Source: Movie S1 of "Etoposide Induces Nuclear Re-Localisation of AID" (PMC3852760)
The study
The authors treat cultured NIH/3T3 mouse fibroblasts with DNA-damaging drugs and examine where in the cell the DNA-mutating enzyme AID (activation-induced cytidine deaminase) is found. Etoposide inhibits topoisomerase II and causes DNA double strand breaks.

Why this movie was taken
Fixed, stained cells show only single time points, and the etoposide dose is high enough to be potentially toxic, so the authors followed living cells during and after treatment. The cells were transiently transfected with GFP-AID; the single greyscale channel is GFP fluorescence, so brightness reports the tagged AID. There is one panel and no separate nuclear marker. Etoposide (200 µM) is added at 00:00 and left for 2 hours, then washed out with several media flushes; imaging continues in standard medium. Inverted microscope with CCD camera, 40x oil objective. One image every 10 min, 95 frames; the printed clock (hours:minutes) runs from 00:00 to 15:40. No scale is given.

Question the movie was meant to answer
Does the distribution of GFP-AID within a cell change during or after etoposide treatment, if so when and for how long, and what happens to the cell over this time?

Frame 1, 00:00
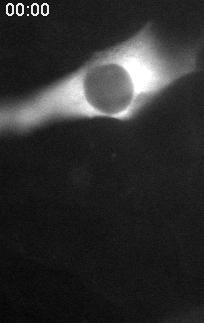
This fibroblast is holding nearly all of its GFP-AID in the cytoplasm, the normal resting state of an enzyme that can mutate the cell's own DNA. AID deaminates cytosine to uracil in single-stranded DNA, which B cells use to diversify antibody genes. From other work, AID shuttles: it enters the nucleus by active import, while CRM1 exports it through a C-terminal export signal, and cytoplasmic anchoring and faster breakdown in the nucleus also keep its nuclear level low. The steady state is therefore a balance that a signal could tip.

Here the nucleus stands out as a smooth, sharply bounded oval much dimmer than the cytoplasm around it, so the envelope is intact and export plus retention are winning. The faint nuclear signal may be a little AID in transit, or cytoplasmic light from above and below in this widefield view. The strongest signal, beside the nucleus, probably reflects thicker cytoplasm as much as concentrated protein. The cell is spread and elongated, with a long process on one side and a broader, pointed edge on the other, so it is well attached and looks healthy.

Etoposide is only now being added, trapping topoisomerase II on cut DNA. The test is whether the resulting breaks shift AID into the nucleus.

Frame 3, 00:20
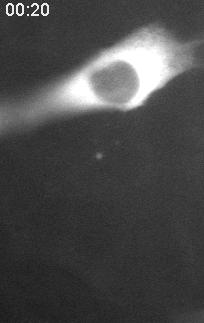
The fibroblast still keeps GFP-AID out of its nucleus 20 minutes into etoposide. From other work, trapped topoisomerase II produces breaks and ATM signalling within minutes, so damage is probably already present, though nothing here reports it. If so, the first breaks are not enough to shift AID's import-export balance at once. The nucleus looks slightly lighter, but the cell-free background has risen too, so this is not evidence of import. Its edge remains sharp, which argues that the envelope is still intact.

What has changed is the cell's shape. Cytoplasm has gathered around the nucleus, where GFP-AID is now brighter, while the long process has dimmed and the pointed corner of the broad end has become blunt. The nucleus has moved a little toward that end and become less rounded. The cell is probably contracting or shifting its body forward, thickening the perinuclear cytoplasm. Ordinary fibroblast motility could explain this as well as drug stress, and new AID synthesis need not be invoked.

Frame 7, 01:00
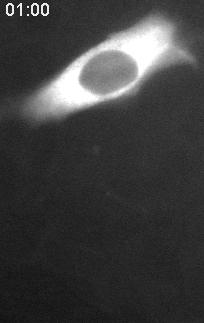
The fibroblast still excludes GFP-AID from its nucleus an hour into etoposide, so import has not visibly overtaken export and retention. The nucleus is slightly brighter against a now darker background, a hint of entry at most: the cell body has become more compact, and thicker cytoplasm above and below would add light too. The nuclear edge blurred and then sharpened again with focus, so the envelope is probably intact throughout.

The cell is gradually drawing in its long process, leaving a short, blunt tail with only a faint remnant beyond it, while the broad end narrows and keeps one tapering extension. This is probably actomyosin contraction with loss of rear adhesions, consistent with either migration or early drug stress. The nucleus has stretched into an oval along the cell's long axis, but its projected area is the same as at 00:00. It has therefore been reshaped, probably by the contracting cell around it, and has not swollen; its smaller outline in the intervening frames went with the loss of focus.

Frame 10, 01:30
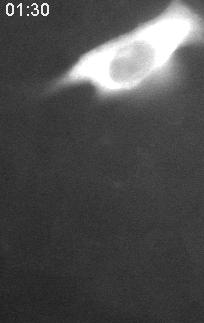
The fibroblast still concentrates GFP-AID in its cytoplasm, but its nucleus is brightening steadily: above background, the nuclear signal rose by about half between 01:00 and 01:30, while the cell's projected area shrank by only about a tenth. This is what early nuclear entry, or weakening export, would look like. It is not proof, because the nucleus has also become less flattened and local thickening of cytoplasm over it would add light. Uneven brightness across one side of the nucleus does fit overlying cytoplasm or a fold. With much of the cytoplasm saturated, the nuclear-to-cytoplasmic ratio cannot settle this.

The cell body is advancing toward its broad end. Its blunt tail gave way between 01:10 and 01:20 to a thin strand beside a concave margin, probably because some rear adhesions released under actomyosin tension while one still holds. A blurred skirt of cytoplasm along one flank suggests part of the cell is lifting or ruffling out of focus. The nucleus now has a smaller outline than at 01:00, as expected if the contracting cell is letting it round up.

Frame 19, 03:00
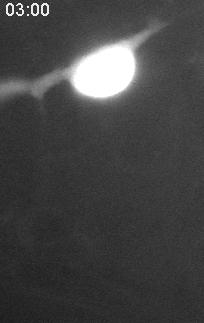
The fibroblast rounded up just as its nucleus was filling with light, so the moment that matters most for AID is only partly readable. The nuclear signal above background kept rising, to about twice its 01:00 level by 01:50, when the nucleus was only a faintly dimmer patch in saturated cytoplasm. By 02:00 it could not be told apart. The cell's projected area fell by under a fifth over that time, so thickening of the whole cell would not account for a doubling; AID entry is likely to contribute, although local piling of cytoplasm over a rounding nucleus could still explain much of it. In companion cells filmed the same way, several nuclei come to outshine their cytoplasm within hours of washout, so entry is plausible here.

The body pulled away on fine strands by 02:00, probably retraction fibres still anchored to the substrate, most of which were gone by 02:40. Between 02:20 and 02:40 the broad end collapsed to a thin process and the body recoiled toward its old tail, so the earlier advance was not sustained migration. Adhesion loss under actomyosin tension is the likely cause, from drug stress, perhaps helped by the medium flushes. Mitotic rounding is possible, though DNA damage usually blocks mitotic entry. The cell remains smooth-edged and tethered by two processes, without obvious blebbing or fragmentation, so death is not evident.

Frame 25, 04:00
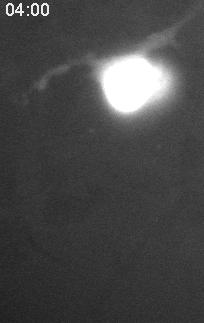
The fibroblast stays rounded after washout, but its surface has become active again. The body was smooth until about 03:40. A small knob then pushed from its free side at 03:50, and by 04:00 that side is drawn to a blunt point while a broad, blurred bulge swells from a neighbouring side. Successive bulges in different places suggest blebbing, where cortical contraction drives cytoplasm out under locally weakened membrane. Single blebs usually last only minutes, so 10-minute sampling cannot follow them. Early apoptosis is possible, but so is the blebbing or ruffling of a cell starting to respread; nothing has fragmented.

The two processes diverge. The one on the side of the former broad end lengthened up to 03:50, and the body has shifted back that way, so the cell can still extend or remodel its edge and has reversed its recoil. The old tail has shortened into a thin, curved, beaded strand, probably as its outer cytoplasm drained back toward the body, although it has not let go completely. GFP-AID still saturates the body, leaving its nuclear level unreadable.

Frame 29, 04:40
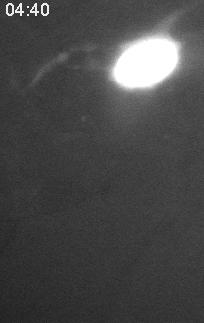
The fibroblast is moving its body toward its former broad end and lengthening along that direction, a sign that it can still generate polarised force nearly three hours after washout. The blurred bulge of 04:00 was gone by 04:10, as expected of a bleb or ruffle that is pulled back, and no fragments were shed. The body then went from rounded to a smooth oval by 04:40. The process ahead of it shortened as the body closed in, so actomyosin is probably pulling against adhesions there.

Behind, the old tail opened into two faint strands near the body while its outer part stayed roughly in place, so some of its adhesion still holds as the body pulls away and stretches it.

A faint, diffuse skirt has spread from the flank away from these processes since 04:10. It could be a thin lamella beginning to respread, or membrane out of focus. The saturated body still hides GFP-AID's nuclear level.

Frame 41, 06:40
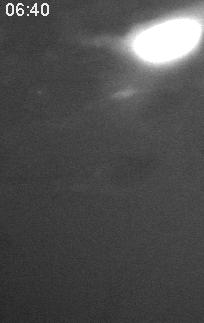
The fibroblast keeps pulling itself toward its former broad end and, after a brief return to a rounder shape, stretches out again: it is compact and blunt-cornered between 05:20 and 06:00, then a longer oval by 06:40. It can evidently still organise traction more than four hours after washout, probably through actomyosin pulling on adhesions ahead. The trailing old tail first joined into one kinked strand, then drew in from its far end to a short, faint stub. Its outermost adhesion has probably released, although the stub may still be held nearer the body.

The skirt of 04:40 had faded by 05:20, so it was not the start of sustained respreading. From 05:30 a small patch containing GFP-AID appeared off the same flank. It met the body as a bulge of its edge at 05:50 to 06:10, then lay apart again, joined by a faint haze, as the body moved away. It is probably a ruffle on a new thin lamella, though a shed fragment is possible.

Over four hours rounded without division argues against normal mitosis. Saturation still hides nuclear AID.

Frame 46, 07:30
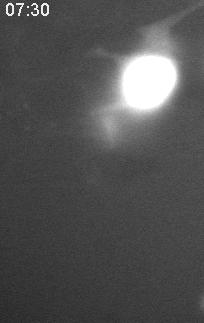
The fibroblast has changed direction: it now pulls its body away from its former broad end and into the new lamella on its flank. The haze linking the patch to the body thickened from 06:50, and by 07:20 a broad, faint sheet of GFP-AID-containing cytoplasm had spread beyond the patch. This supports a ruffle or fold on a lamella over a shed fragment. The body followed, slowly until 07:00 and then faster, probably as new adhesions at the front gave actomyosin something to pull on.

As the body advanced it shortened from a long oval to nearly round, leaving a triangular web and thin strand behind it, probably a new tail still anchored where it had been heading. By 07:30 the front sheet had condensed into a brighter fold, so it may be partly retracting. The stub of the original tail stayed almost in place and is again joined to the body by a strand, so part of it is still attached.

This coordinated protrusion and traction argues against ongoing death, but the saturated body still hides nuclear AID.

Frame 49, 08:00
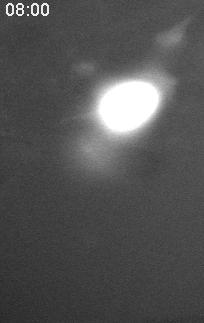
The fibroblast keeps migrating into its flank lamella, and its rear attachments are thinning out. The body moved steadily away from the former broad end, going from nearly round to an oval tilted roughly along its path. Ahead of it, the fold that looked partly retracted at 07:30 spread into a diffuse sheet, gathered into a brighter patch at 07:50, then spread again, reaching further forward overall. Such cycles fit a lamella that ruffles between bouts of protrusion.

At the rear, the triangular web narrowed by 07:40 and a dark gap separated it from the body at 07:50. Its cytoplasm then shifted away from the body toward its anchored tip, probably elastic recoil after the link broke or became too thin to see. Only a faint haze spans the gap at 08:00, perhaps a remaining tether or a rear ruffle. The stub of the original tail has also lost its visible strand, yet it drifts after the body, so a fine connection may persist.

Leaving tail pieces behind is common in migrating fibroblasts and need not mean apoptosis. Nuclear AID remains unreadable.

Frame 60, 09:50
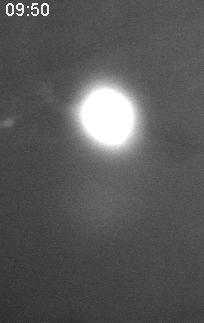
The fibroblast is losing its rear attachment and steering its body toward the front lamella, while sending out a new thin process from one side. The gap at the rear was not a completed break: by 08:20 to 08:40 a continuous, blurred streak of GFP-AID-containing cytoplasm again joined the body to the piece left near its former broad end. That streak then shortened and faded to nothing by 09:50, probably because adhesions released and actomyosin drew its cytoplasm in, although some of it may have thinned out or left focus.

The new process, faint at first, carried a bead by 08:30 that moved steadily outward. This fits a cytoplasmic swelling carried along an extending strand, but with the strand invisible by 09:50, the bead could now be a detached fragment.

The faint front sheet advanced in cycles, and the body turned and moved after it, fastest after 09:30. The cell still generates directed force nearly eight hours after washout, without dividing or collapsing into fragments. Saturation still hides nuclear AID.

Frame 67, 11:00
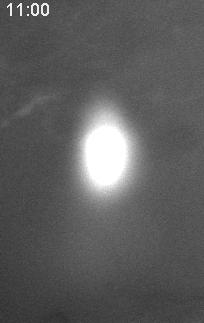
The fibroblast is again pulling its body into the front lamella, and stretching along its path as it goes. It crept forward at first and moved fastest after 10:40, going from a blunt, rounded shape to a narrow oval. A blurred wedge of GFP-AID-containing cytoplasm grew behind it, probably because traction at the front outpaced release of remaining rear contacts. Ahead, the sheet gathered into a patch at 10:20 and at 10:50, then thinned into a broad haze, so the ruffling cycles continue.

The bead seen at 09:50 passed out of view, but from 10:00 a kinked strand appeared along its route. This favours a swelling on a process over a detached fragment. The strand stayed in place as the body left and no longer visibly reaches it, so it may be anchored and left behind, or could belong to a neighbour.

The saturated area has narrowed as the cell elongates, which need not mean AID loss, and its nuclear level remains unreadable. Nine hours after washout, sustained force generation still argues against death.

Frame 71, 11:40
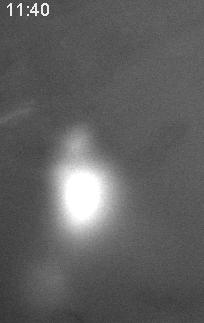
The fibroblast keeps hauling its body into the front lamella, now turning toward a ruffle on one side of it. The broad front haze gathered into a thin band at 11:10, then into a rounded patch further ahead by 11:20. That patch thinned and condensed again at almost the same place while the body closed in, so the front probably paused on adhesions that actomyosin could pull against. The body crept until 11:30, then jumped. The side strand also shifted in that step, so some of the jump may be field drift.

Behind, the broad wedge narrowed from 11:10 and by 11:40 was a distinct lobe joined to the body by dimmer cytoplasm, probably a tail stretched between the advancing body and a lingering rear contact.

The saturated core has shrunk while its blurred margin widened. Defocus or flattening could explain this as well as lower GFP-AID, and the nucleus remains unreadable. The cell shows no fragmentation more than nine hours after washout.

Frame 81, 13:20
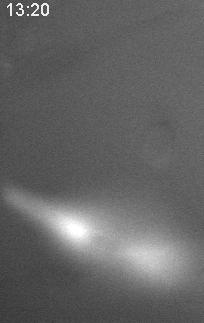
The fibroblast is finally respreading, more than eleven hours after washout, and as it flattens a dimmer zone is opening in its middle, probably the nucleus again excluding AID. At 12:00, with almost no saturation left, the cell centre was its brightest part and showed no dip. A shallow dip appeared at 12:20 and deepened until 13:10, to less than half its earlier signal above background, while the cytoplasm just behind it stayed near saturation. Export overtaking import would do this. Flattening is the main alternative, since thinning would uncover a nucleus that blur and overlying cytoplasm had hidden, and the zone has no sharp edge yet, so it could also be thin cytoplasm.

The cell abandoned the lamella it had been following: by 12:00 the body had become a triangle, and by 12:10 a faint sheet was extending in a new direction, opposite a blunt rear lobe. The cell then lengthened until about 13:10, probably as front protrusion pulled against a rear anchor, which shows that it can still rebuild adhesions. Its rear has since thinned into a tapering process as GFP-AID-rich cytoplasm shifted toward the body, while the diffuse front gathered into a broad, brighter lobe. The two bright regions are unequal and joined, and arose by stretching, so division is unlikely.

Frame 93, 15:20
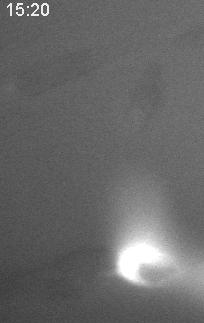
The fibroblast is again visibly keeping GFP-AID out of its nucleus, 12 to 13 hours after washout. The dim zone of 13:20 resolved by 14:00 and became a sharp oval ringed by bright cytoplasm at 14:40, so it was most likely the nucleus, with the two bright regions being cytoplasm on either side. Focus helped reveal it, and a large vacuole is possible without a nuclear marker, but its size and smooth outline fit one intact nucleus. At 14:40 its signal above background is no higher than it was at 00:00, so little extra AID remains in it. This argues against apoptotic nuclear breakup and completed division. Export and retention evidently dominate now. If AID did enter during the nuclear brightening before rounding, that entry was reversible.

The cell also repolarised: its rear process thinned and was nearly gone by 14:20, while a faint, broad lamella extended from one flank by 14:40. A new rear point then drew in between 15:00 and 15:20, probably by actomyosin contraction, as cytoplasm packed into a saturated crescent beside the off-centre nucleus.

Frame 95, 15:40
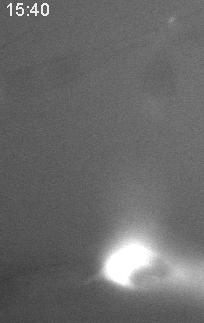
The fibroblast ends the movie alive and still with most GFP-AID outside its nucleus, nearly 14 hours after washout. The nucleus remains a dim, off-centre area against the saturated cytoplasm, but its outline is now less even and the thin cytoplasmic rim around its outer side has faded. Defocus or a shift in the overlying cytoplasm explains this more simply than renewed import, which would be expected to fill the nucleus.

Cytoplasm is still packing to one side: the crescent thickened into a bean shape as the body moved steadily away from the broad sheet beyond the nucleus. A fine spike became clearer ahead of it, perhaps an adhesion being pulled on or a new protrusion, while the flank haze withdrew, mostly after 15:30. Actomyosin contraction is probably rounding that side.

Across the movie, AID is cytoplasmic before rounding and again after respreading. In between, nuclear signal doubled before saturation hid it, and a dim nucleus re-emerged from 12:20. A reversible nuclear phase is therefore likely but not proved in this cell, and its long-term survival is unknown.

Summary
AID shuttles through the nucleus. From other work, active import is normally outweighed by CRM1 export, cytoplasmic retention and nuclear breakdown (PMC4565580), keeping this DNA mutator away from most of the genome. This fibroblast shows that resting balance at 00:00, with a sharp, dim nucleus in bright cytoplasm, and through the first hour of etoposide. From about 01:10 the nucleus brightened steadily. By 01:50 its signal above background had doubled from the 01:00 level and it was barely dimmer than the saturated cytoplasm, while the cell contracted and drew in its processes, probably through actomyosin tension and loss of adhesions.

By 02:00 the cell was rounding, and its thick, saturated body hid the nucleus for roughly ten hours. It stayed active: it recoiled toward its old tail by 02:40, bulged at about 04:00, pulled back toward its former broad end until 06:40, then reversed into a new flank lamella from 07:00. It respread from 12:00. A dip in signal opened at 12:20, deepened until 13:10 and resolved into a sharp nuclear oval at 14:40. The cell ended at 15:40 still excluding most GFP-AID, without visible division or fragmentation.

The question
The movie answers partly. GFP-AID is clearly cytoplasmic at 00:00 to 01:00 and again by 14:00 to 14:40, so any nuclear enrichment was reversible. The doubling of nuclear signal by 01:50 is larger than the shrinkage of the cell alone would give (under a fifth of its area), so entry beginning during treatment is likely; thickening over a rounding nucleus remains the alternative. From 02:00 to about 11:50 saturation hides the nucleus. At 12:00 saturation is nearly gone and the cell centre shows no dip, but blur and thickness limit that reading. Exclusion probably returned between 12:20 and 13:10. If so, nuclear AID could have lasted up to about ten or eleven hours, but its peak and duration cannot be measured in this cell.

The companion movies support entry. In several cells treated the same way, including one with a nuclear marker, the nucleus comes to outshine the cytoplasm between about 03:30 and 05:50, and in some it stays so to the end; others keep AID cytoplasmic. The response therefore varies between cells, and in lymphoma cells etoposide had no significant effect on AID localisation (PMC4914351). The fate of this cell is clear: it rounded, stayed motile, respread and survived the recording. None of the movies is an untreated control, so etoposide as the cause is not shown here.

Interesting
1. The fibroblast lost and then regained nuclear exclusion at about the times it rounded and respread. AID entry and adhesion loss may share a damage or stress signal, or rounding may simply mask the nucleus. I am confident of the timing, moderately of entry, not of the link. Use unsaturated confocal stacks with a nuclear marker and a co-expressed inert red protein, and compare vehicle and etoposide with and without ATM or ROCK inhibitors.

2. The rounded cell travelled and reversed direction, following a faint lamella. Low adhesion may favour a compact, contractile mode of migration. The movement is well supported, since small substrate specks shifted little while the body moved; the mechanism is a guess. Combine fiducial beads, LifeAct imaging and traction microscopy with myosin inhibition.

3. Recovery here contrasts with companion cells whose nuclei stayed bright. Repair of the breaks could restore export, or nuclear AID could be degraded and replaced by new cytoplasmic protein; both are guesses. Track a break reporter such as 53BP1 beside photoconvertible AID, with CRM1 and proteasome inhibitors added during recovery.

